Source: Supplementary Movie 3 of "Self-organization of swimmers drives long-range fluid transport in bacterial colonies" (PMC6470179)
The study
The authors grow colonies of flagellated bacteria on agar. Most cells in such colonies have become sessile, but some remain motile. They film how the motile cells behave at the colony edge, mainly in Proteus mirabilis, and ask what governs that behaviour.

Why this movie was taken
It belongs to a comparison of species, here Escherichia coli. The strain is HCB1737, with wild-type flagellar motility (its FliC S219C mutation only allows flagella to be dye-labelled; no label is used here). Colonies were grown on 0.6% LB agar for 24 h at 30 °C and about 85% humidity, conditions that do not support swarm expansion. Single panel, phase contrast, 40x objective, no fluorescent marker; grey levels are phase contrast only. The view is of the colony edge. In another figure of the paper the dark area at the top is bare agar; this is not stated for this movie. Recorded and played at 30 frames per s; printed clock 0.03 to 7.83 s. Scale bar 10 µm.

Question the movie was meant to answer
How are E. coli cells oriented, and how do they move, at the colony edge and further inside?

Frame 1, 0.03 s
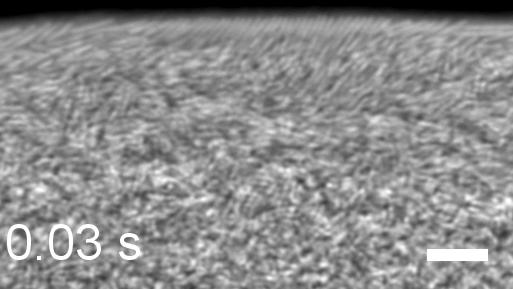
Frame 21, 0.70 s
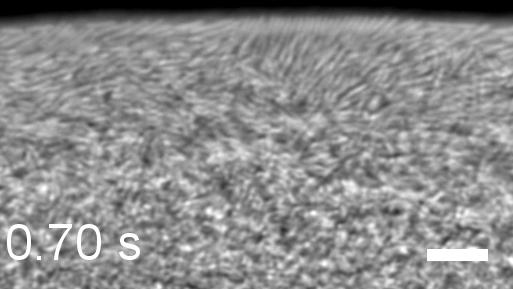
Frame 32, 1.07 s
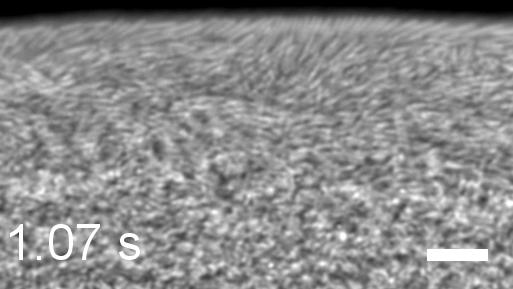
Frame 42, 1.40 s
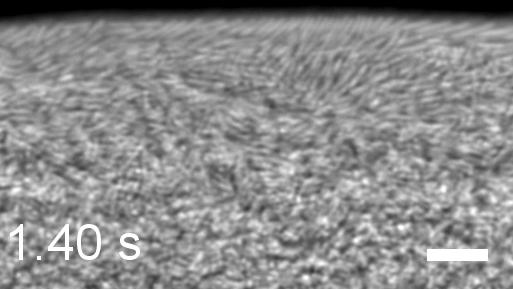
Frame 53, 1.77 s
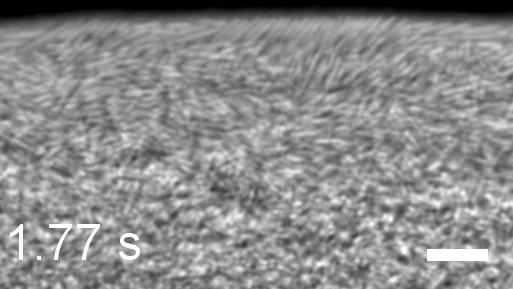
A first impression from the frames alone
Flux mismatch: cells slow two- to four-fold at mid-rim, then leave fast. Seen: arrival at roughly 20-40 µm/s, passage at about 6-19 µm/s, exit usually near 30-40 µm/s (about 17 µm/s around 5.5 s). Over seconds, the same cells per second must pass each point unless they pile up or leave. The slanted band reaches deepest (about 15-17 µm) when the stream is slowest, so the lane may widen inward. Inference: cells are diverted inward or into another layer and rejoin downstream, or density rises strongly. A jam alone does not say which. Fixed contrast below the swimmers could bias measured speed low.

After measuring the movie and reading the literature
Stream at colony rim slows and bends inward
In one movie of an E. coli colony edge, the one-way stream of swimming cells slows at least twofold where cells stand steeply to the edge, and the image pattern drifts inward there; whether cells really leave and come back was not tested.

Swimming E. coli circle the rim of this colony in one direction. The first reader said they slow two- to four-fold part way along, and inferred that cells leave the lane or pile up. No cells were tracked or counted over the lane depth, so the second part cannot be settled here.

The slowing is real. With the rim straightened and fixed contrast removed in two ways, cells 1.3 µm from the edge move at 30-33 µm/s on arrival, about 10 in the slow zone and 31 on leaving. Kymograph lines bend sharply at entry and exit, and synthetic slanted rods are measured correctly. The drop is at least 2.2-fold in 18 of 18 overlapping windows, though in two of them, near 5.5 s, the slowest point is at the field border. This is one zone in one movie.

Slow cells stand steeply: medians are 33 µm/s at 15-22 degrees and 10 at 46-60. B. subtilis shows a weaker link and a passing stall. P. mirabilis has no steep patch, but slows near its borders without one.

Does the flow balance? The lane widens from about 8 to 11-12 µm, yet speed summed across it halves, then largely recovers. The image pattern moves inward upstream in 18 of 18 windows and outward downstream in 14 of 18; in three of four time blocks equal tilt carries opposite signs. At 8 µm depth inflow averages 90 µm2/s against a loss of 94, but block by block the ratio runs from 0.6 to 1.7. At two-frame lag it is 76 against 104, and deeper it fades. The outward return covers about 30% of the recovery. The method has a small inward bias. So some inward diversion is supported; rejoining is not. A balancing density rise looks unlikely from the spacing across cells, but is not excluded, because peak counts include texture and thickness is unknown. The claim that the band is deepest when the stream is slowest was not confirmed.

The best account is a partial jam: tilted cells press on an edge they cannot cross, slide slowly, and push part of the stream inward. The pressing is inferred, and tilt alone is too weak.

The paper describes a uniform ring in P. mirabilis and calls E. coli the same but less robust. Its Supplementary Fig. 2B already shows uneven rim speed and inward-leaning arrows, without comment. Tilted stacking of active rods at walls is known. I found no report of slow zones in such rings, in a limited search.

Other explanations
1. A density rise that fully balances the slowing (the reader's refuting case). Not excluded. Peaks per µm along the rim rise 0.39 to about 0.70, so the outermost row's count falls from 12 to 7 per s, less than the threefold fall in speed. With tilt, spacing across cells is about 0.8 upstream, 1.0 slow, 1.0 µm downstream (inference), which argues against tighter packing; but peak counts are partly texture (they stay near 0.45 deeper down) and thickness is unknown. 0.15.
2. Vertical movement into another layer: would fill the gap below 8 µm; cannot be tested in one focal plane. Alone 0.12, as a contributor likely.
3. Rotation of rods about the rim contact, giving inward then outward motion with no cell leaving: a form of lane widening, not separable here. 0.13.
4. Fixed contrast, aliasing or aperture error: rejected for rim speed; still open for depths over 10 µm, where correlation is lower and fixed texture strong. 0.05.

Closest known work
PMC6470179 (source, opened): nearest. Same ring and tilt, and an uncommented inward lean in Supplementary Fig. 2B. What is left as new: a lasting slow zone in the ring, its link to tilt, and paired inward/outward motion.
PMC10733302 (opened in part): simulated self-propelled rods stack at an angle at a kinked vesicle wall; same idea of tilted stacking at a boundary, but simulation, a kink, no through-stream.
PMC7326100 (abstract only): E. coli swarm cells jam and back out by reversal; no rim stream.
Wensink & Löwen 2008 (rods tilting at a wall): known only through the source paper's citation. Darnton 2010 was searched for, not found.

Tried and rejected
Counting bright peaks in time as a cell count: about 8 per s even where nothing moves, so dropped. Band depth against minimum speed: no clear relation. cos(tilt) as the full cause: too weak. Fixed-contrast bias: excluded near the rim. Flux closure: holds on average at 8 µm only, fails deeper, at lag 2 and downstream. Tilt as a general cause of slowing: not seen in P. mirabilis.

